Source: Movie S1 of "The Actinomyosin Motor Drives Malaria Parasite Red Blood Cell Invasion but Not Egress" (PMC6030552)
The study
The authors use rapamycin-induced DiCre recombination to delete GAP45, a component of the parasite's actinomyosin motor complex (glideosome), in asexual blood stages of Plasmodium falciparum, and test what the motor does in exit from red blood cells (egress) and in invasion of new ones.

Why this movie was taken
It compares mature schizonts of the two treatments in the same field. GAP45:loxP parasites were either mock-treated (DMSO; unstained, grey) or rapamycin-treated (ΔGAP45; blue). Blue is the DNA dye Hoechst, added to one culture before the two were washed and pooled; here it serves to tell the cultures apart. Parasites were tightly synchronised beforehand with compound 2, an inhibitor of the parasite kinase PKG. Single panel: DIC light microscopy with the blue signal overlaid. The printed clock runs from 00:00 to 38:10, read as min:s (videos described as 40 min); about 13.5 s per frame if evenly spaced. Scale bar 10 µm.

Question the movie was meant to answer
Do schizonts lacking GAP45 differ from mock-treated ones in whether, when and how they undergo egress?

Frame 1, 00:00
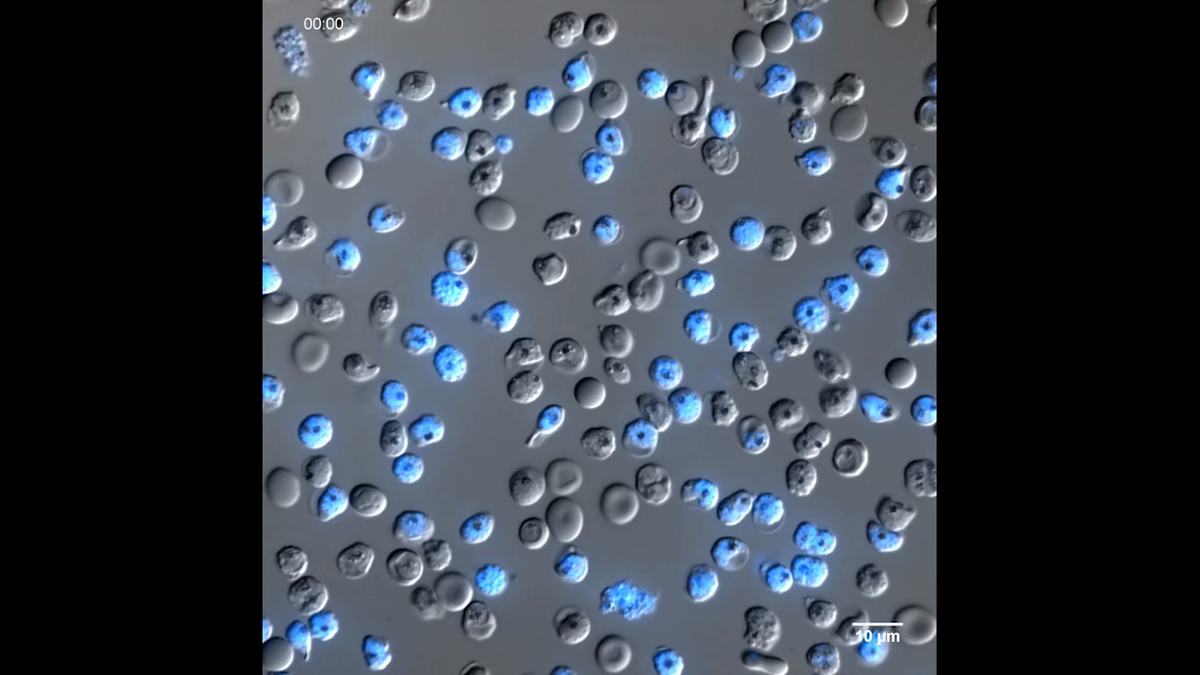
Each infected red cell here holds a mature *P. falciparum* schizont, a packed set of daughter merozoites inside a parasitophorous vacuole within the host cell. Many look granular around a dark spot of haemozoin, the crystal left from digested haemoglobin; the smooth, featureless discs are uninfected red cells.

In work elsewhere, egress starts when cGMP activates PKG. The protease SUB1 is then released into the vacuole, the vacuole membrane breaks, the host cytoskeleton is cut, and the red cell membrane ruptures, scattering merozoites. Compound 2 holds schizonts before this step, so washing it out should let both cultures proceed nearly together. GAP45 helps anchor myosin A between the merozoite's inner membrane complex and plasma membrane, where the motor drives invasion. The open question is whether that motor also helps merozoites break out or disperse.

At time zero, most schizonts of both treatments are still enclosed, several with a pale rim of host cell visible beside the parasite mass. Two Hoechst-labelled ΔGAP45 clusters, however, are already irregular clumps of merozoites with no clear enclosing outline, so they have probably egressed before filming without dispersing well. Two clusters cannot establish a phenotype, and handling could have burst them; the mock-treated neighbours are the comparison to watch.

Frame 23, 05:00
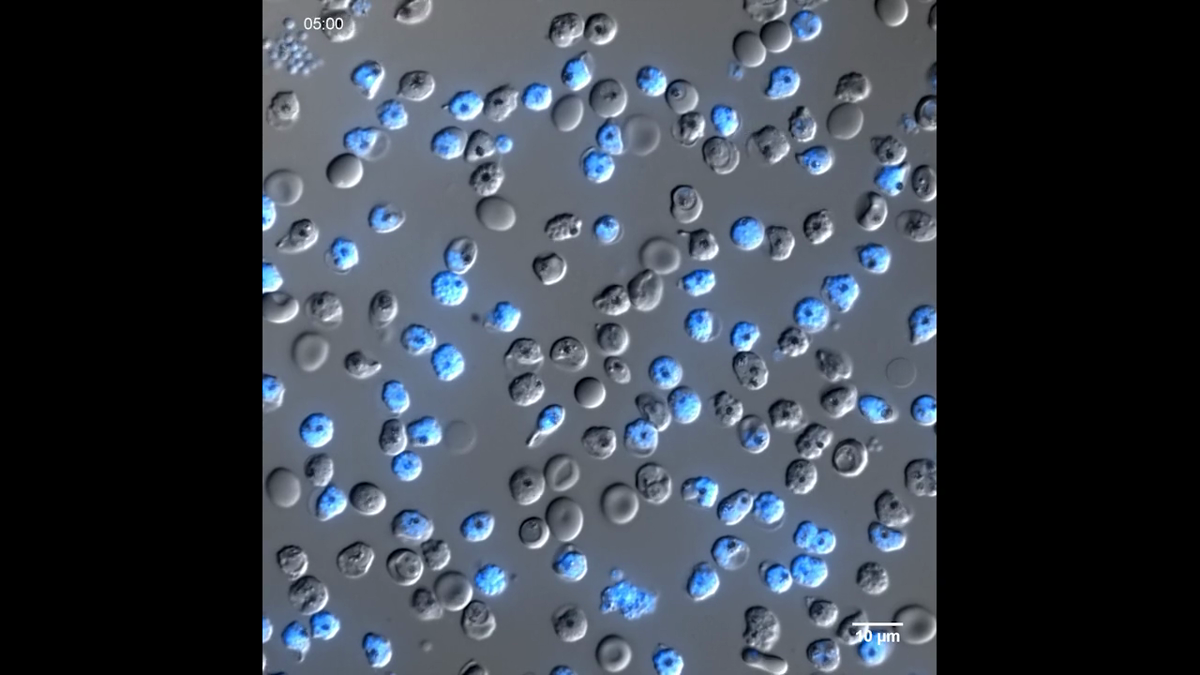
Most schizonts of both treatments remain intact five minutes in, and I see no clear rupture of an enclosed schizont, so this interval gives no difference in egress timing. Probably PKG signalling and the proteolysis downstream are still building toward rupture after compound 2 washout.

The informative change is in one ΔGAP45 cluster that was already open. Its merozoites begin to peel away by 00:50 from one side, half the group is still a tight clump at 02:40, and by about 04:10 most are separate, countable cells in a loose group. Merozoites lacking GAP45 can therefore come apart at least partly. The slow, uneven loosening suggests residual membrane or adhesion giving way rather than one burst of recoil, with fluid movement perhaps helping. The second cluster stays clumped.

One smooth, round, apparently uninfected red cell became a faint ghost within about 20 seconds, near 02:30, without releasing merozoites. It lost its haemoglobin by lysis, so ghosting alone is not evidence of egress here. Small bodies appearing beside other cells may be free merozoites drifting in.

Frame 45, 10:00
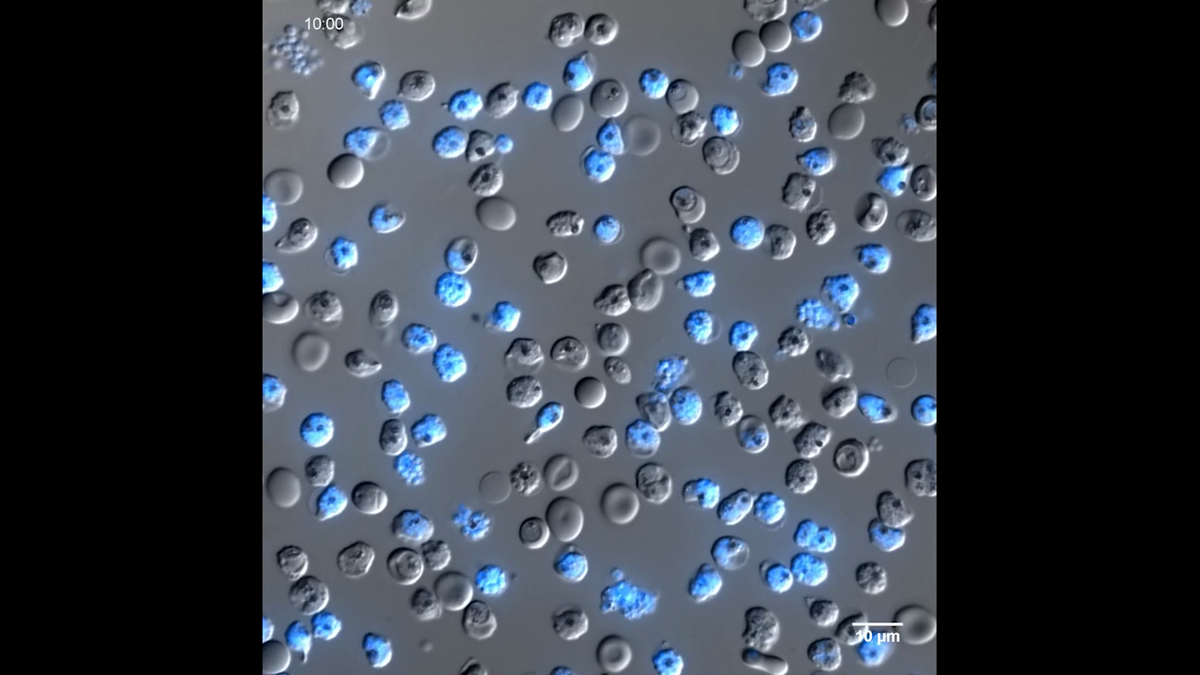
Both cultures now start to egress on camera, and the first schizont to open is mock-treated. Between 05:30 and 05:40 its smooth, filled outline collapses to a rosette of distinct bodies around the haemozoin, with only a faint rim left. The host cell has thus probably lost its haemoglobin, although the merozoites stay packed together.

ΔGAP45 schizonts follow closely, so the GAP45-dependent motor is not needed to break the host red cell. Four enclosed Hoechst-labelled schizonts opened: one by 06:40, one by 07:30, and two between 09:00 and 10:00. In those last two, a compact, rounded schizont became a merozoite group within about half a minute. That abruptness fits sudden membrane failure after proteolysis, with stored tension probably pushing the parasites out. Beside one, a dark body has separated from the merozoites, probably the haemozoin-containing residual body.

The two earlier groups became countable merozoites but stayed within roughly one or two red-cell widths. Limited spread could reflect lost motility or adhesion, but the mock rosette stays even tighter. Unlabelled merozoites are harder to see, so four ΔGAP45 events against one do not show earlier egress.

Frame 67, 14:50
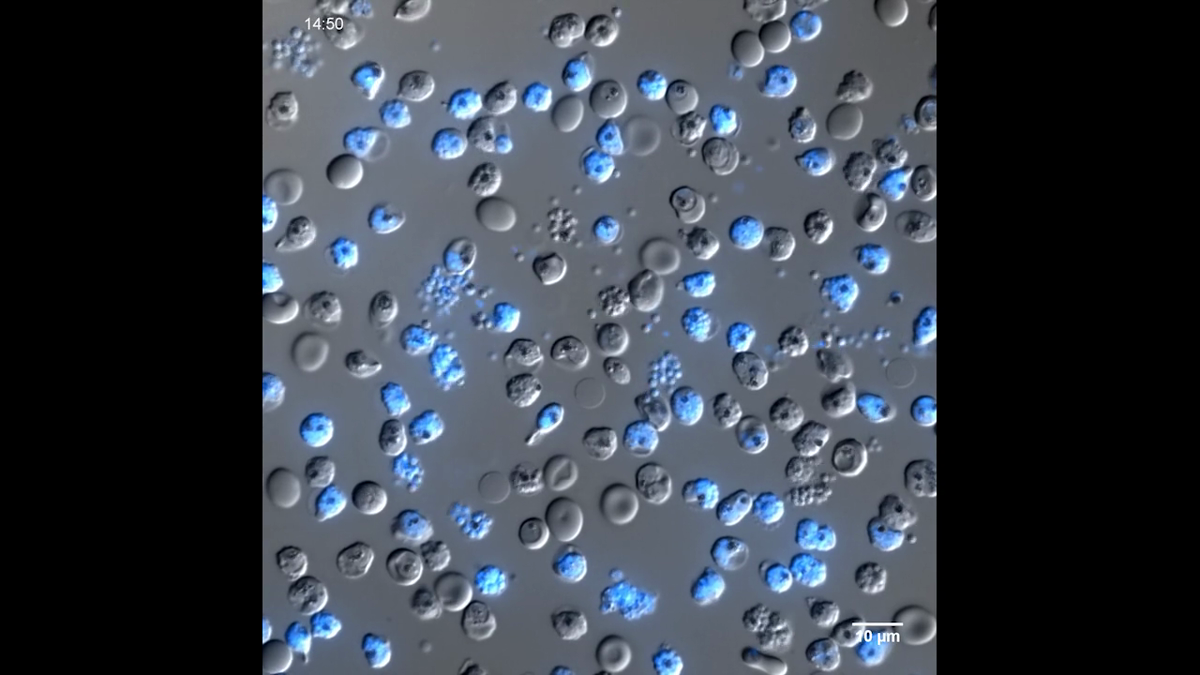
Mock-treated schizonts now egress in numbers, so rupture in the two cultures overlaps in time. One opened into a merozoite rosette by 11:30, another between 11:20 and 11:50, and two more had become merozoite groups by 14:50. ΔGAP45 schizonts keep opening alongside them: one ruptured by 10:50 and spread into countable merozoites over the next minute or two, and another opened by 13:20. This fits PKG release triggering both cultures, with the lytic steps working without GAP45.

The comparison also weakens my earlier suggestion that limited spread might reflect lost motility. Mock-treated merozoites likewise remain partly clustered. One ΔGAP45 group, already open at 10:00, instead broke apart within about two minutes, and by 13:20 its merozoites lay in a loose line roughly 15 µm long. Some were carried back and forth on the way, so fluid movement and recoil could produce that line without active gliding.

Another smooth, round, apparently uninfected red cell lysed to a ghost by 11:30. Free merozoites now lie among the cells, but I cannot identify invasion.

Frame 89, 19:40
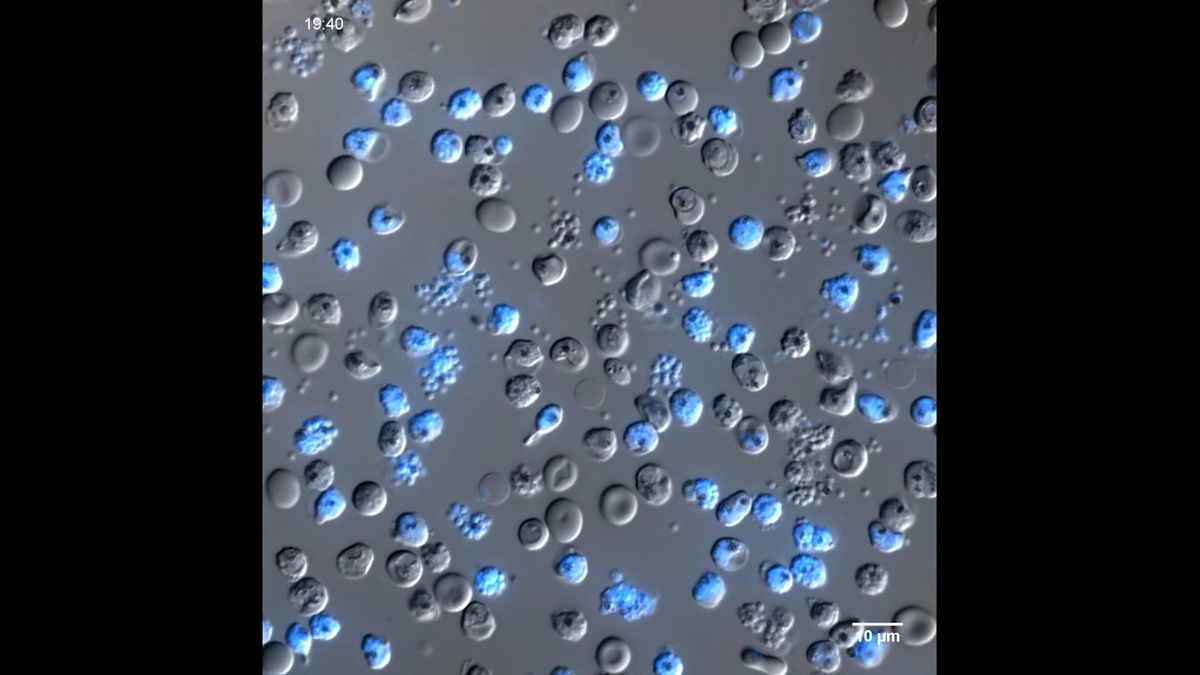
Both cultures are still egressing, so the lytic programme keeps running at similar times with or without GAP45. One mock-treated schizont gives the clearest sequence. It is compact to about 15:20, a tight rosette by 15:40 and burst by 16:20; by 17:20, merozoites lie around a clustered core. A long compact stage followed by an abrupt opening fits gradual proteolysis ending in sudden membrane failure. A second mock schizont opens by 18:10. Two ΔGAP45 schizonts also open abruptly, one between 17:40 and 18:30 and one near 18:50, the latter as a rosette that stays together. A third opens gradually, its pale host rim fading between about 15:00 and 17:00. An older ΔGAP45 cluster loosens into countable cells.

Dispersal varies within each treatment: one mock rosette strings out by 16:20, much like the earlier ΔGAP45 line, so such spreading does not distinguish them.

Near released mock merozoites, an unlabelled merozoite-sized body moves along the edge of a smooth red cell from 17:00. At 17:20 the cell is drawn to a point on its far side, and it is round again by about 17:40. Merozoites elsewhere deform red cells before entry, so this may be an attempted invasion, but no entry is visible.

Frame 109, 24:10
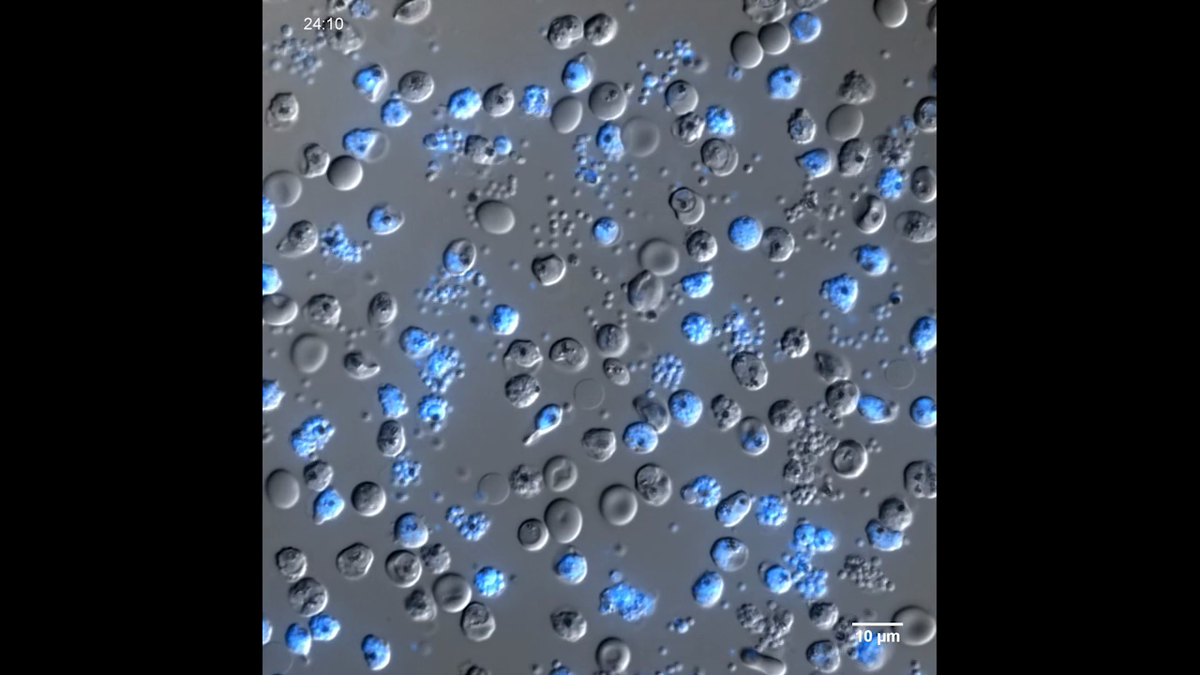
Egress is now at its busiest so far, and ΔGAP45 schizonts dominate it. About eleven of them open in this interval, alongside four mock-treated ones, which fits PKG-triggered proteolysis peaking in the labelled culture. The schizonts still at risk differ between groups and unlabelled ones are harder to stage, so this does not mean faster egress without GAP45. It does argue against any delay.

The two treatments go through the same steps. A mock schizont beside a smooth red cell is a tight rosette at 20:20, burst by 21:20 and well scattered by 22:00, leaving a dark, probably haemozoin-containing residual body. One ΔGAP45 schizont, still round at 23:00, is open by 23:20 and its merozoites span about 15 µm by 24:10. Spread that fast without GAP45 favours passive forces, probably membrane recoil and fluid motion, over the motor. The ΔGAP45 rosette formed near 18:50 holds for two minutes, then bursts at about 21:00. Other ΔGAP45 groups stay clustered, but so do mock ones.

Mock merozoites also lie against that smooth red cell, but I see no entry. Another smooth, rounded red cell lyses to a ghost just after 19:40, within one frame interval.

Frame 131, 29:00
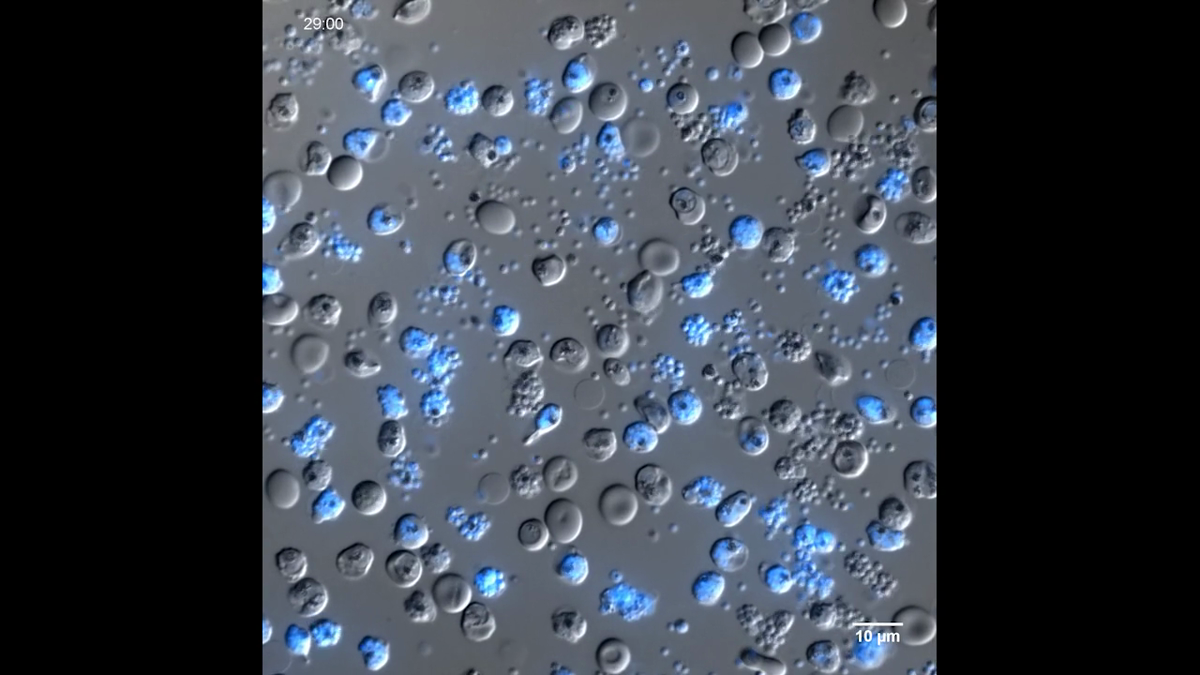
Egress now runs mainly through the mock-treated culture, which weakens any impression from the previous interval that ΔGAP45 schizonts were ahead. About eight mock schizonts open, against three Hoechst-labelled ones and a fourth loosening at 29:00, so the balance probably reflects when individual schizonts complete PKG-triggered proteolysis after washout. Many of both types remain closed.

Speed and spread vary within treatments. One mock schizont, compact at 25:00, is burst by 25:40 and dispersed by 26:40, leaving a dark, probably haemozoin-containing body. Another is still enclosed at 26:40, opens by about 27:40, and is an elongated merozoite cluster by 29:00.

One ΔGAP45 schizont loosens into a countable rosette by about 25:40 and then holds together for over three minutes, but a mock rosette formed by 27:30 also stays compact. Another ΔGAP45 rosette comes apart by 25:40. Retained membrane or merozoite adhesion could therefore hold clusters regardless of the motor; a subtle dispersal defect would need counting.

From about 26:50, a Hoechst-labelled body lies over a smooth red cell beside an opened ΔGAP45 group. The cell keeps its oval outline, so this looks like attachment of a merozoite without deformation; I see no clear entry.

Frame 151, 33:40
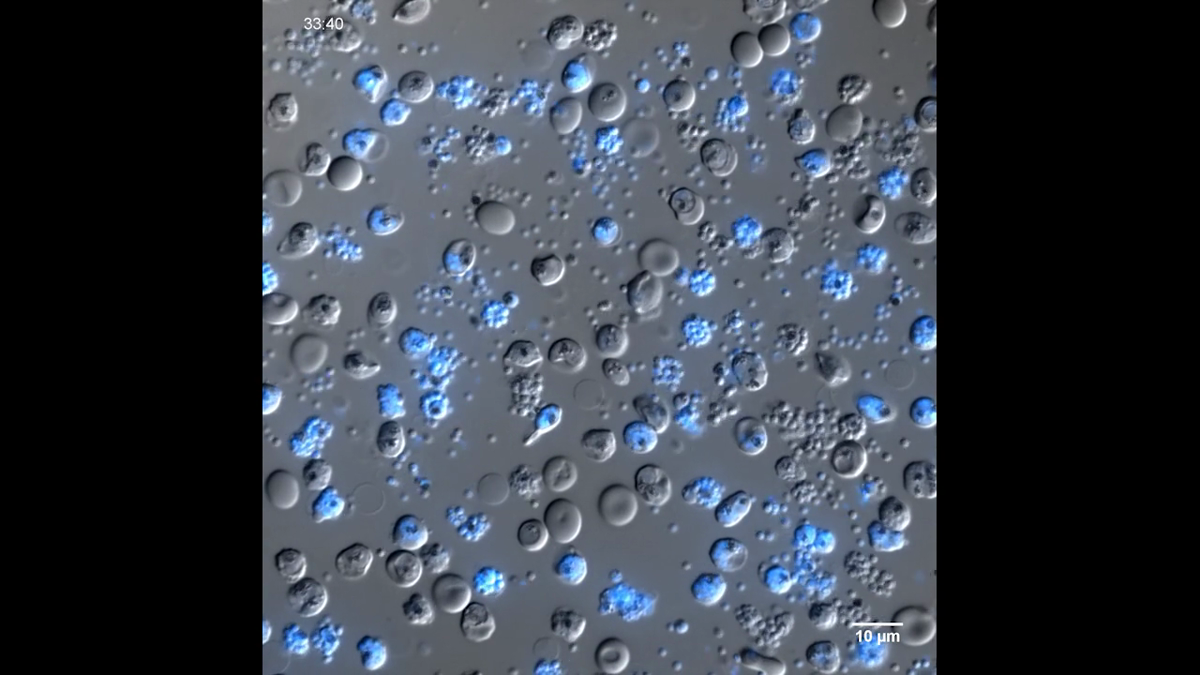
Schizonts lacking GAP45 again complete egress in numbers, half an hour into the record. About twelve open in this interval against four mock-treated ones, so the balance swings back after the mock-rich stretch before. That fits asynchronous completion of the same PKG-triggered proteolysis, and gives no sign that losing GAP45 delays it.

The final step is equally abrupt in both. One ΔGAP45 schizont is round and closed at 31:20 and ruptured by 32:10, two others open between 33:30 and 33:40, and around the same time one mock schizont becomes a merozoite group and another scatters. Other ΔGAP45 schizonts loosen into rosettes by 31:20 and stay together, as mock rosettes have done.

One older ΔGAP45 cluster thins into scattered merozoites, and a clump from another is carried about 20 µm in some two minutes, probably by fluid movement. One mottled, round red cell becomes a ghost between 31:30 and 31:50. Small bodies pass it but it leaves no merozoite cluster, so I do not count it as egress. Many schizonts of both types remain closed, and I see no clear invasion.

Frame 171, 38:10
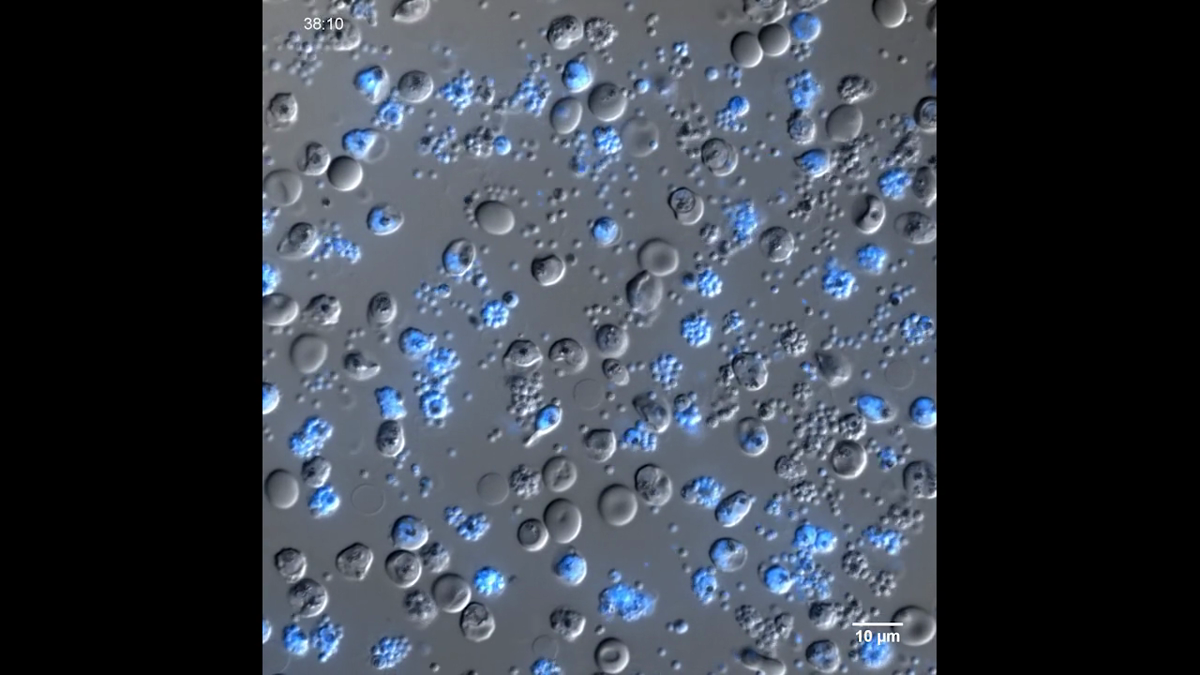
Schizonts lacking GAP45 keep egressing to the end of the record. About seven open in this interval: two by 35:10, two between about 35:00 and 35:50, one by 36:40 and two between 36:40 and 37:30. One is closed at 35:10 and a spread cluster of merozoites by 35:50. Another ends as separate merozoites around a dark, probably haemozoin-containing body. Two mock-treated schizonts also open, one of them scattering by about 36:10.

Across the whole record, both cultures go through the same sequence, overlap in timing and vary in dispersal. Among schizonts that open on camera, the middle of the distribution falls near 24:30 for ΔGAP45 and 25:10 for mock. Egress therefore does not require the GAP45-dependent motor, and PKG-triggered proteolysis with membrane recoil is the likely driver. A small difference in rate or dispersal would need replicate counts. The closed schizonts left in both cultures may simply be late or unable to rupture.

A red cell with a single small pigmented parasite also vanishes by lysis near 37:20, leaving no merozoite group. One Hoechst-labelled merozoite rests against a pale red cell from about 35:40 without visible entry, so an invasion role remains untested here.

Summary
Mature schizonts of both treatments leave their red cells one by one through the record. In other work, PKG activity is needed to discharge SUB1 and start the proteolysis that opens vacuole and host cell [PMC3649973]; the movie shows only the physical outcome. At 00:00 most schizonts are closed, although two ΔGAP45 clusters are already open. The first to open on camera is a mock schizont near 05:40, whose merozoites stay packed; ΔGAP45 schizonts follow by 06:40. Both cultures then keep egressing, with ΔGAP45-rich and mock-rich stretches alternating, until 38:10. Typically a compact schizont becomes a rosette within seconds to half a minute, then holds or bursts, while a few loosen gradually. Merozoites scatter or stay clustered, sometimes around a dark, probably haemozoin-containing residual body. Groups lacking GAP45 can spread about 15 µm in little over a minute, probably through membrane recoil and fluid movement rather than active motility. Free merozoites touch red cells without visible entry.

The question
The movie answers this largely for egress itself. ΔGAP45 schizonts egress in the same sequence as mock schizonts and over the same period. I count about 43 labelled and 25 unlabelled openings on camera, with medians near 24:30 and 25:10. Compare 10:00 (both have begun), 19:40 (both open) and 38:10 (many of each open). So I see no delay or deficit without GAP45, and the motor appears dispensable for egress. About 20 labelled and roughly twice as many unlabelled infected cells stay closed, but several of the latter hold small or irregular parasites, so the larger labelled count is not evidence of faster egress. A modest difference in rate or spread is not excluded: unstained merozoites are harder to see, some openings are gradual, and Hoechst signal weakens in scattered merozoites. Only one culture carries dye, without a swap, this is one field, and gene loss is not verified cell by cell.

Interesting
Several round red cells without a visible schizont lyse to ghosts, each within one or two frames (near 02:30, 11:20, 19:45 and 31:40). They look spherical beforehand, so fragility is a good candidate; light damage or released parasite factors could also explain it. The lysis is clear, the cause unknown. Uninfected cells could be filmed alone, with and without egress supernatant or illumination.

Some merozoite groups stay clustered for ten minutes or more in both treatments, while others scatter quickly; the mock rosette of 05:40 is still packed at 38:10. Retained membrane or merozoite adhesion may hold them, independently of GAP45. I am confident of the variation, less so of its cause. Membrane dyes, gentle flow and measurement of merozoite spacing would help.

An unlabelled merozoite-sized body runs along a red cell that is briefly drawn to a point at 17:20, whereas Hoechst-labelled bodies rest on red cells from about 26:50 and 35:40 without deforming them. This would fit a motor role in invasion, but three contacts are an anecdote. Scoring deformation and entry per contact, with fresh red cells and faster imaging, would test it.

